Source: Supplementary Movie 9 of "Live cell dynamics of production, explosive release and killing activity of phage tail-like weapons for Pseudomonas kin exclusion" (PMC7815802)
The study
The authors use genetics, electron microscopy and live imaging to study phage tail-like particles (R-tailocins) encoded by the plant-associated bacterium Pseudomonas protegens CHA0, and test whether they play a part in competition with related strains.

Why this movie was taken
It belongs to a set pairing Pf-5, another P. protegens strain, with CHA0 wild type or mutants lacking some viral particle loci. Here CHA0 is wild type. It was treated with mitomycin C (DNA damage, used to induce viral particle production) for 30 min, washed, then mixed with untreated Pf-5 on an agarose patch. Pf-5 carries mTurquoise2 (blue); CHA0 is unlabelled (dark grey) and its particles are not tagged. Left: bright field (phase contrast) with the blue signal overlaid; right: CFP channel alone (mTurquoise2). White arrows were added by the authors to point out CHA0 cells. One image every 5 min; printed clock, time after induction, 90 to 565 min. Scale bar 5 µm.

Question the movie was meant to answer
What happens over time to CHA0 and Pf-5 cells growing near each other after CHA0 was treated with mitomycin C, and does it depend on where the cells are?

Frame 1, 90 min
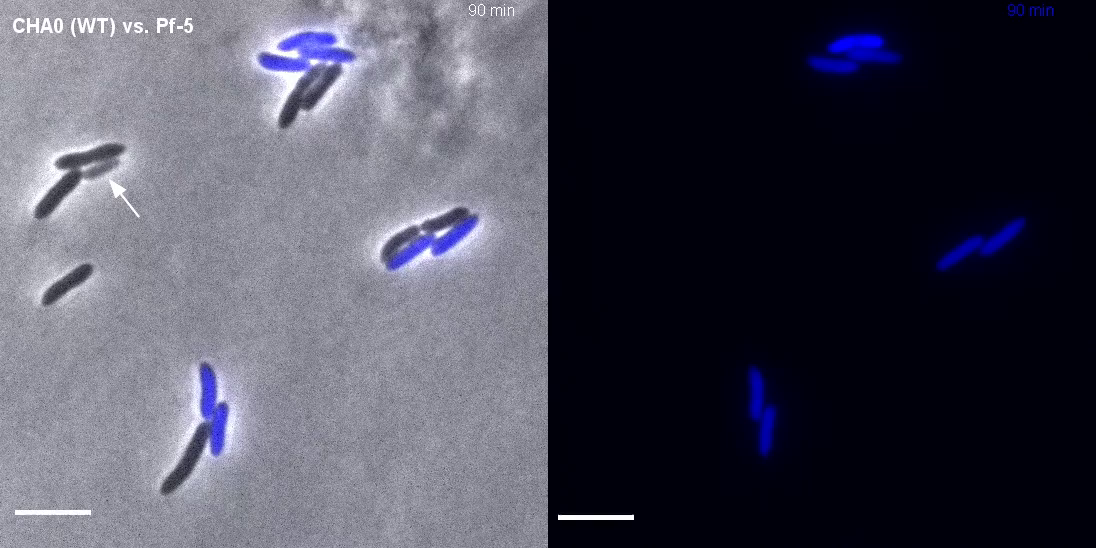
Two closely related *P. protegens* strains share this agarose patch. CHA0 has been exposed to mitomycin C, which crosslinks DNA. In pseudomonads, such damage activates RecA and relieves repression of prophage and tailocin genes. R-tailocins are contractile, headless phage tails that carry no DNA. They assemble in the cytoplasm and get out only when holin and endolysin burst the producer, so release costs that cell its life. A released particle binds surface receptors, often LPS, and drives its tube through the envelope, depolarising a susceptible target. The experiment asks whether induced CHA0 cells lyse, and whether Pf-5 or CHA0 cells close to a lysis site then suffer. CHA0 also carries prophages, so lysis alone will not identify the weapon.

At 90 min most CHA0 cells are still intact, their dense cytoplasm keeping them phase-dark; one touching Pf-5 is rather long, possibly because the SOS response is delaying division. The arrowed CHA0 cell, lying against sister cells and away from any Pf-5, is already pale and thin, so it has probably lost cytoplasm through lysis, though the burst itself was not seen. All seven Pf-5 cells retain mTurquoise2, showing intact envelopes. Three mixed groups put the strains in direct contact, while the CHA0-only cells offer a comparison.

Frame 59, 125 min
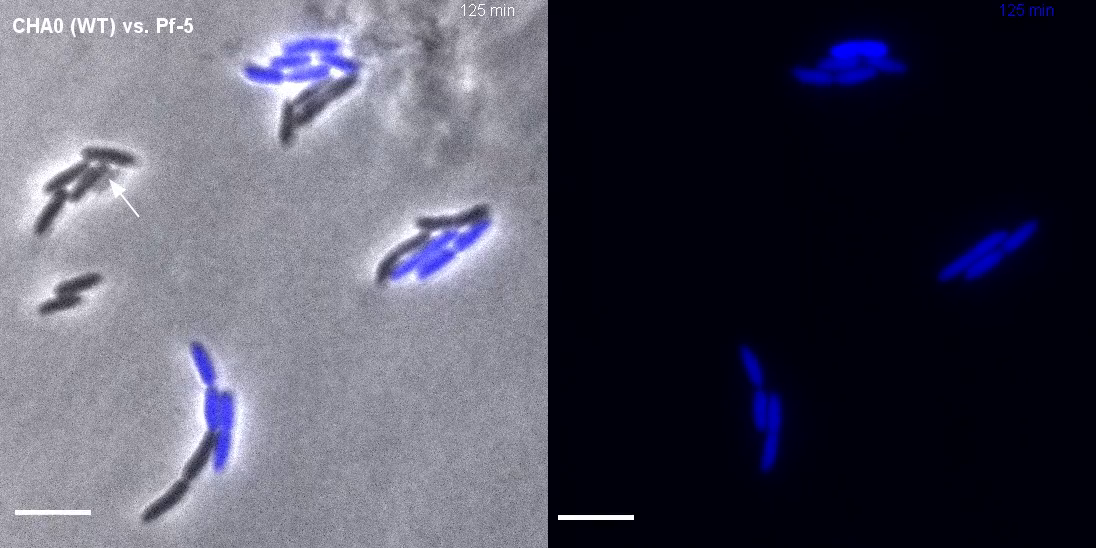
Both strains are mainly growing and dividing. Pf-5 has gone from seven cells to about twelve, all retaining mTurquoise2, so its envelopes hold even in direct contact with CHA0. Contact alone is therefore not visibly harmful over this interval.

Most drug-treated CHA0 cells keep dividing too: the lone cell constricts, splits and its daughters slide alongside each other, and the long cell touching Pf-5 separates into two. That weakens my earlier suggestion of delayed division for that cell. The short mitomycin pulse has probably left damage that many cells can repair, with only a minority committing to lysis, although late lysis remains possible.

The arrowed CHA0 cell neither elongates nor divides and has become fainter, supporting the view that it is a dead ghost. Its sister cells stay dense and divide against it, as expected if CHA0 resists its own particles. The nearest Pf-5 is over 10 µm away, but in the study's movie of tagged tailocins a burst scatters particles over tens of micrometres, so distance alone would not spare it. This cell emptied before the movie began and may have released few particles, or done so before the strains met. I see no clear new lysis.

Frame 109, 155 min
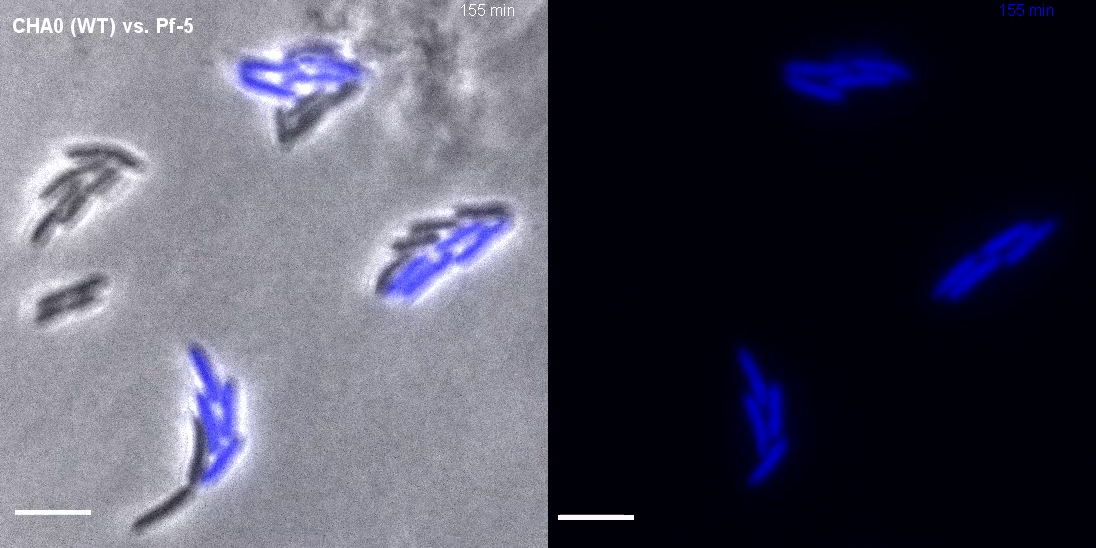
A Pf-5 cell has died. In the uppermost mixed group, the cell with the strongest mTurquoise2 signal stays bright through 145 min, loses most of that signal by 150 min, and at 155 min only a grey, unlabelled body remains in its place. Such an abrupt loss points to a ruptured envelope and escape of cytoplasmic protein; bleaching or dilution by growth would be gradual, and neighbouring Pf-5 cells keep their signal.

The cause is unclear. This cell lay on the side of the group away from CHA0, with living Pf-5 cells between, and I see no definite CHA0 lysis beside it. Neither point excludes tailocins, which in the study's tagged movie scatter tens of micrometres from a burst; the CHA0 cell that was already empty at 90 min could have supplied them. Pf-5 also carries its own phage and tailocin loci, so spontaneous self-lysis remains possible. The cell has scarcely lengthened since 90 min while growing brighter and its neighbours divided, so it was stalled and still accumulating reporter long before it leaked.

Elsewhere both strains keep growing, and Pf-5 cells pressed against intact CHA0 still divide, so contact with an unlysed producer remains harmless.

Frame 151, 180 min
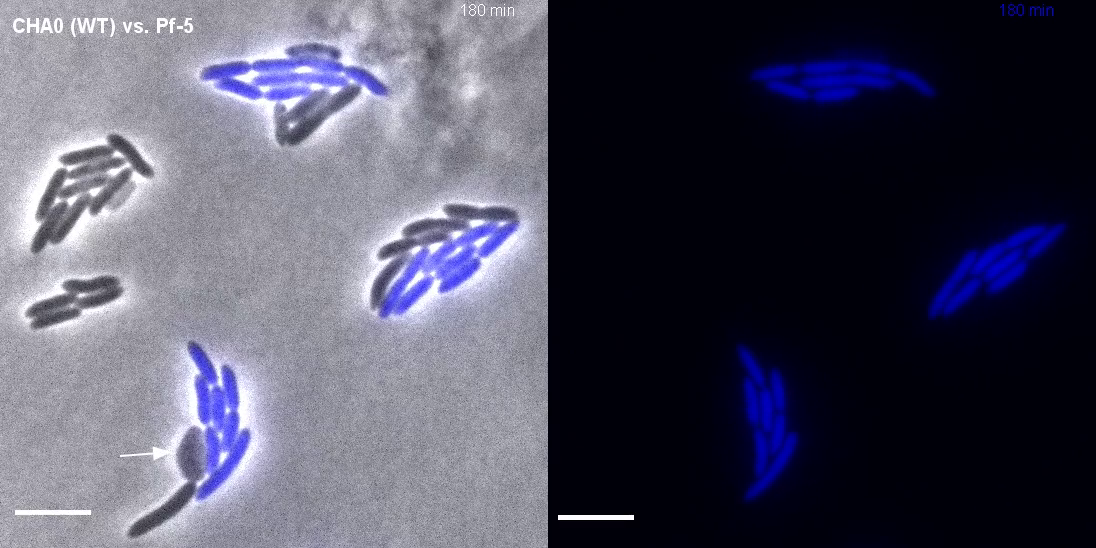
An induced CHA0 cell is starting to lyse right against Pf-5. In the lowest mixed group, the arrowed cell stays a dense, narrow rod through 175 min, then within one 5-min step swells into a paler, lemon-shaped body. Such sudden rounding suggests the peptidoglycan has given way while turgor still pushes outward, as when holin admits endolysin to the wall, a known prelude to explosive lysis in *Pseudomonas*. The cell is still grey, so its contents are not all gone. Tailocins, phages or both may be inside; none is visible.

This cell and its sister have not divided since they separated, so I dismissed SOS-delayed division too early.

The touching Pf-5 cells still retain mTurquoise2, and Pf-5 divides in all three mixed groups, with no new deaths. CHA0 cells beside the old ghost also keep dividing. Pf-5 cells bordering the swollen cell now offer a better-placed test than the earlier, distant lysis.

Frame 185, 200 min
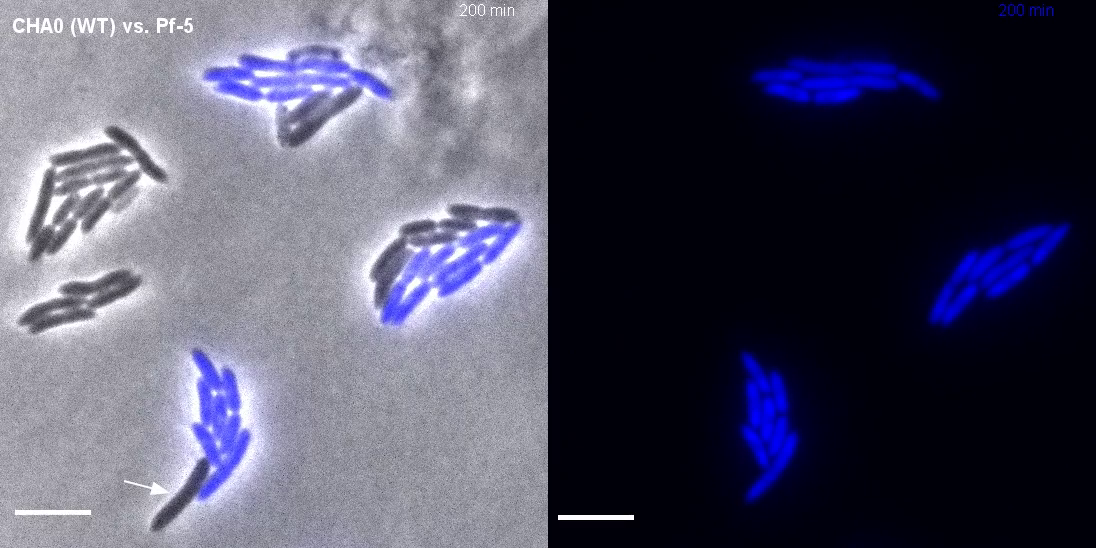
The swollen CHA0 cell has burst, and Pf-5 growth breaks at the same time. Within 5 min of rounding up the CHA0 cell disappears, leaving no visible ghost, as expected when turgor shatters a digested wall. The adjoining Pf-5 cell swings into the vacated space and the undivided CHA0 sister, still dense, shifts against the group; this is mechanical rearrangement, not attack.

Labelled Pf-5 area had been rising by about a third every 20 min in each mixed group. Between 180 and 200 min it rises only about 1% in the lowest group, beside the burst, 8% in the uppermost and 15% in the right-hand one, while CHA0-only groups still expand by about a third. No Pf-5 cell lyses. The other groups lie some 20 µm away, but in the study's movie of tagged tailocins a burst scatters particles that far; unseen lyses could also contribute.

mTurquoise2 brightens most where growth falls most, so the cells probably go on making or maturing reporter that growth no longer dilutes. R-pyocins are reported to collapse membrane potential and ATP production at once (PMC12694933), so continued reporter gain suggests slower injury here. Retained signal is therefore no proof of health.

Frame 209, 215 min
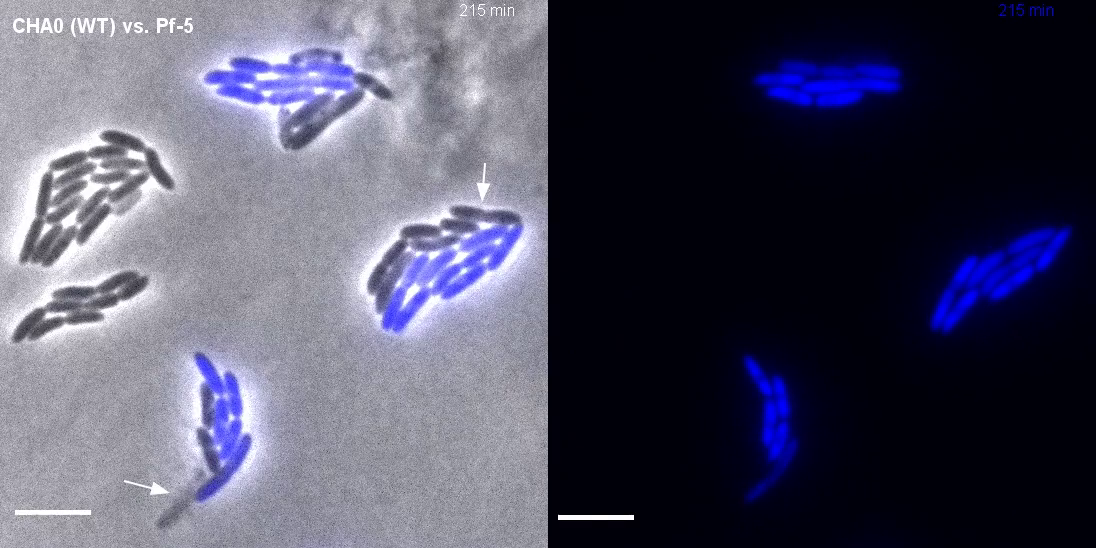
Pf-5 cells are now dying beside lysed CHA0. In the lowest mixed group, the Pf-5 cell lying where the first CHA0 cell burst loses most of its mTurquoise2 by 210 min, its flank neighbour is only partly dimmed then, and both are unlabelled by 215; the long cell touching the remaining CHA0 sister is dimming. They stay as dense rods, so their envelopes probably leak protein without exploding. Because a tailocin channel should be too narrow for mTurquoise2, leakage may be secondary envelope failure after depolarisation; phage or Pf-5 self-lysis remains possible.

The CHA0 sister lyses between 205 and 210 min, leaving a pale ghost. Pf-5 fades in the same interval, so the first burst, about 25 min earlier, is the better candidate: a delayed death would explain the earlier stall.

A Pf-5 cell in the uppermost group, touching CHA0, also loses its signal between 205 and 215 min. A small CHA0 cell in that group has been paling since about 175 min, so it may be lysing slowly and supplying particles, though no burst is visible. In the right-hand group the newly arrowed CHA0 cell remains dense and Pf-5 keeps mTurquoise2. CHA0-only groups keep growing and dividing.

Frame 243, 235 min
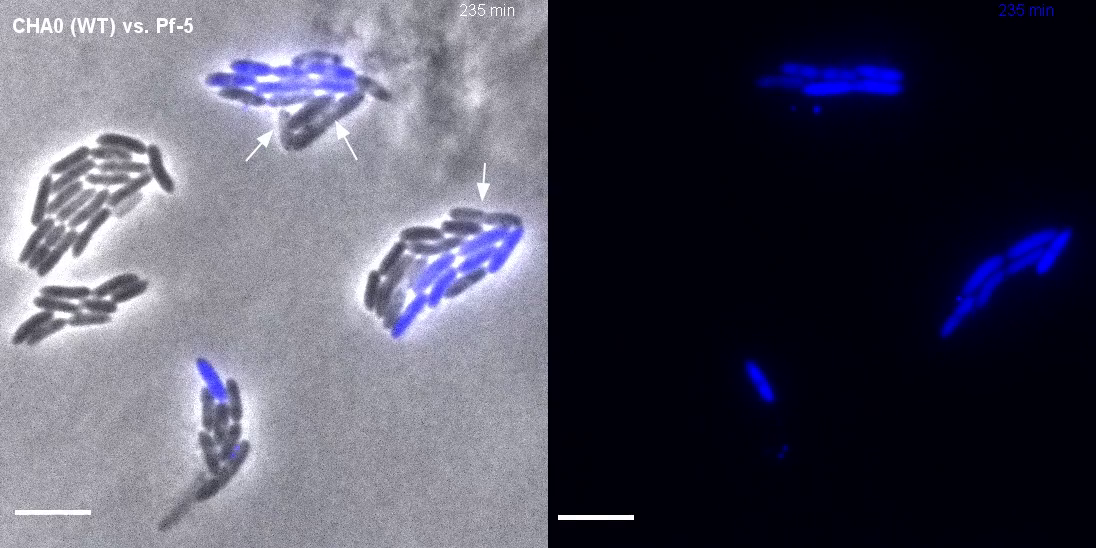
Pf-5 death has become collective and is now seen in all three mixed groups. In the lowest, the Pf-5 cell touching the CHA0 ghost loses its last mTurquoise2 by 220 min. The middle Pf-5 cells dim together by 225 and are nearly empty by 230, apart from small residual foci. Only the Pf-5 cell at the end farthest from that ghost stays bright. This pattern suggests a locally spreading dose, though dying Pf-5 could also release its own lytic agents.

In the uppermost group, the arrowed CHA0 cells look pale and are probably lysing or lysed. Pf-5 facing them goes dark between 230 and 235 min, while rows farther away mostly keep their signal. In the right-hand group, the arrowed CHA0 cell begins to pale at about 225 min and has lost part of its density by 235, without a burst. Pf-5 bordering CHA0 at the opposite end loses signal by 230 and an outer Pf-5 cell by 235, almost as soon as the paling starts. Since Pf-5 there had slowed 40 min earlier, its fatal hits may well predate this lysis, and distance from CHA0 does not explain every death.

CHA0-only groups keep expanding, and most CHA0 beside dying Pf-5 stays dense. This strain selectivity fits R-tailocins, but also a phage to which CHA0 is immune.

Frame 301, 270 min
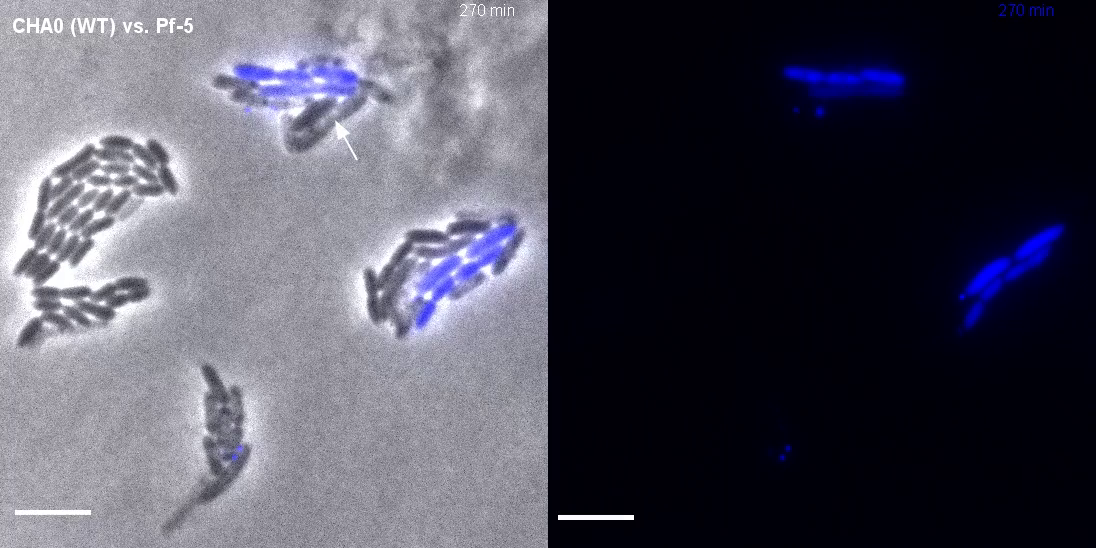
Pf-5 keeps collapsing cell by cell, and in the lowest group no Pf-5 is left with cytoplasmic mTurquoise2. Its last bright cell, farthest from the ghost, holds full signal at 240 min and is empty by 245, roughly an hour after the first CHA0 burst beside that group. Near-to-far death fits a spreading dose, though relay by dying Pf-5 remains possible.

In the right-hand group, the arrowed CHA0 cell goes on paling: it has lost most of its density by 250 min and is little more than an outline by 270, so it lyses by slow emptying rather than a burst. One Pf-5 cell empties between 245 and 255 and another by 270, so this leak may be feeding the later deaths. It began only about when the first Pf-5 cells there died, and those had already slowed, so it is an unlikely trigger for them. In the uppermost group, a whole Pf-5 row dims sharply between 265 and 270.

Emptied Pf-5 mostly persist as grey rods, unlike the burst CHA0 cell, suggesting leaky envelopes. Still-bright Pf-5 barely grow, so many may already be compromised. CHA0-only groups continue dividing, so general starvation is unlikely.

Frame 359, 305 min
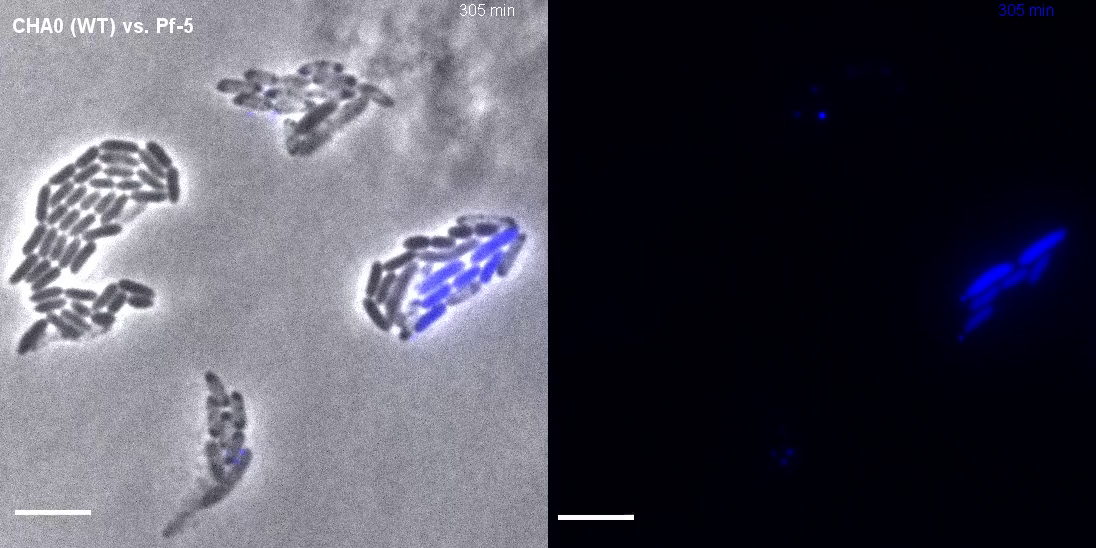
The uppermost group has lost its last intact Pf-5 almost at once. The bright row is still full of mTurquoise2 at 270 min, and by 275 both it and the dimmed row beside it are empty apart from a few persistent foci. Such synchrony suggests neighbours sharing a dose or a lytic agent, rather than slow cell-to-cell progression. The CHA0 cluster there contains pale, granular bodies beside a dense rod, consistent with local lysis, though I see no discrete burst that times the collapse.

The right-hand group fares differently: about six Pf-5 cells keep their signal through 305 min, even beside emptied sisters, so proximity alone does not set the time of death. They may have received fewer particles, perhaps because dead envelopes adsorb some. They enlarge slowly, by perhaps 10 to 15% in half an hour, so at least some are still active.

CHA0-only groups stay dense but now expand only modestly, so shared nutrient or oxygen limits may be starting to slow both strains. They cannot explain why Pf-5 stalled at 185 min, when CHA0-only groups were still expanding fast, nor Pf-5's selective, abrupt leakage.

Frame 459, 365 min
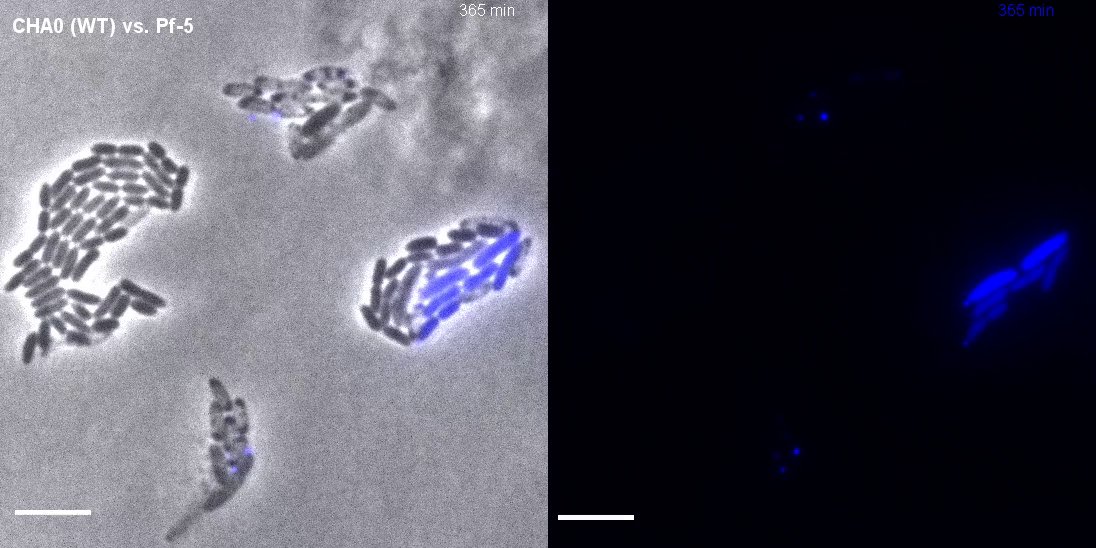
Killing of Pf-5 has paused. The roughly six labelled cells in the right-hand group all keep cytoplasmic mTurquoise2 for the full hour, and I see no new CHA0 lysis. Any free particles may by now be adsorbed to dead envelopes, or these cells may be less susceptible; the frames cannot separate the two.

The survivors are not uniform. The two brightest Pf-5 cells are broad and hardly lengthen, probably because they are stalled and keep accumulating reporter. Some dimmer ones are active: one lengthens along the outer edge, and the lowest appears to divide by 365 min. Concern about the survivors' health therefore holds for some of them, not all.

CHA0 in the same group and in the CHA0-only groups also grows slowly, with some division, so shared limits such as nutrients or oxygen probably contribute. Emptied Pf-5 remain as increasingly granular shells with none refilling, as expected for dead cells; their persistent foci are probably trapped or aggregated reporter.

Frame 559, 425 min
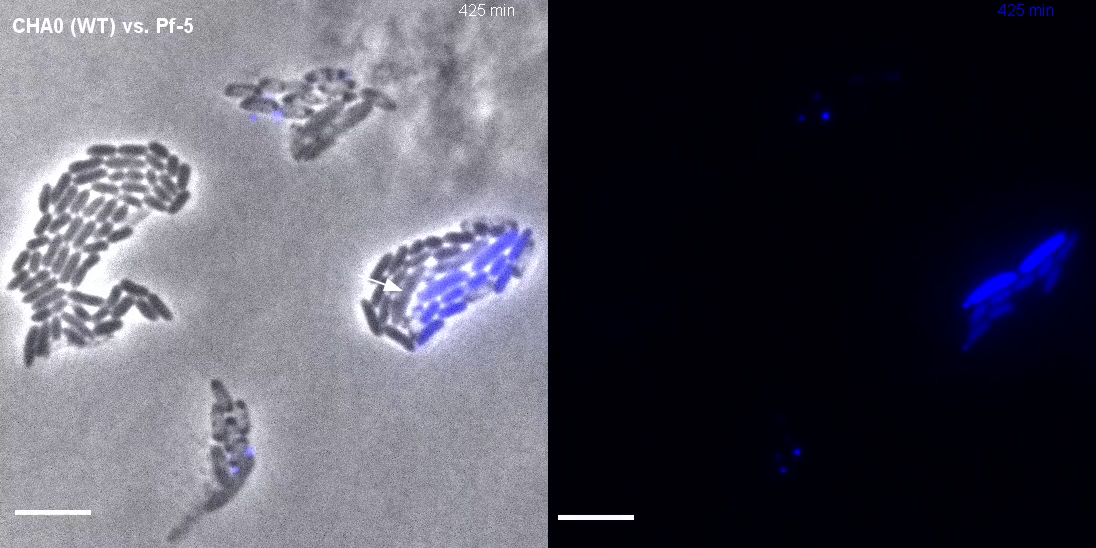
CHA0 is still lysing almost seven hours after induction. In the uppermost group, the arrowed cell, the last conspicuously dense rod there, holds its contents through 400 min, pales from 405 and is a flat grey ghost by 425. So abrupt a loss fits late phage- or tailocin-driven lysis, though delayed death from mitomycin damage is possible. Unlike the cell that burst without trace, it leaves its shell. No labelled Pf-5 remains beside it. The survivors lie over 10 µm away, within the range tagged tailocins cover in the study's burst movie, but a cell that empties without exploding may not throw particles so far, so their survival says little.

The right-hand group could offer a better test. Its arrowed CHA0 cell is long, undivided and close to labelled Pf-5, but it was already paler than its sisters at 365 min and keeps its outline; it may be failing, without a clear burst.

All Pf-5 survivors retain mTurquoise2. The brightest barely grow, while dimmer ones seem to lengthen or divide slowly. CHA0 along the rim divides into shorter cells, so induction still has very different outcomes among sisters.

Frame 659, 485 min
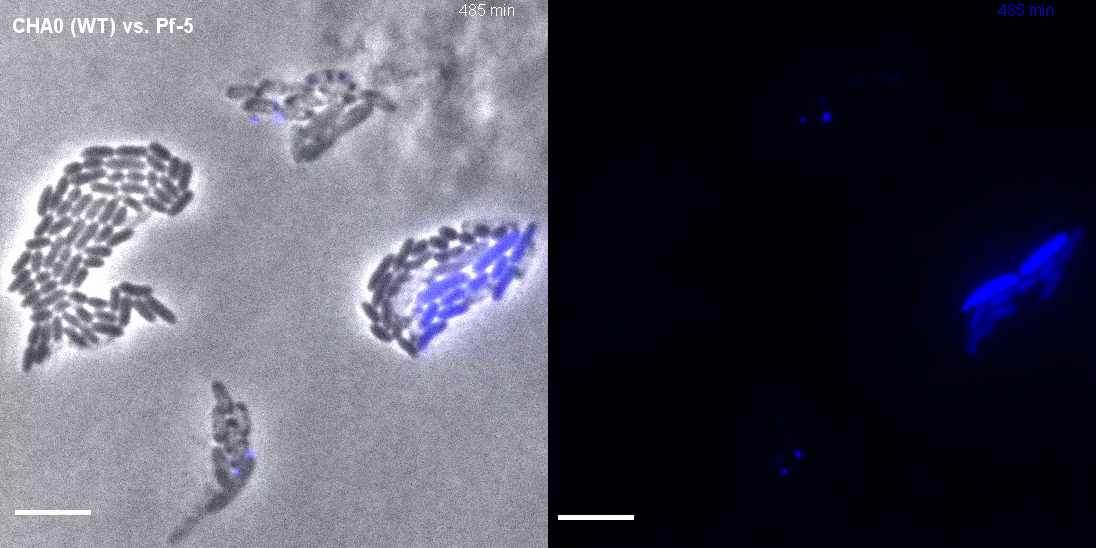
The arrowed CHA0 cell in the right-hand group has now lysed. It still forms a long grey rod at 425 min but by 435 has cleared to a pale patch, so it lost its contents within about 10 min. Adjacent CHA0 cells stay dense, as expected of resistant sisters.

This is the best-placed late test of killing, and the Pf-5 survivors pass it visibly: all keep cytoplasmic mTurquoise2 for the next 50 min. After the first burst in the lowest group, nearby Pf-5 leaked within about 30 min. This lysis may have released few active particles, having come late from an already failing cell, or dead Pf-5 envelopes in between may have adsorbed them. The survivors may also be less susceptible, whether through altered receptors or slowed physiology. Retained reporter cannot exclude depolarisation, and a delayed death is still possible.

Both strains enlarge little. CHA0 along the rim becomes shorter and rounder, probably dividing with little growth as resources run down. Emptied Pf-5 elsewhere does not recover.

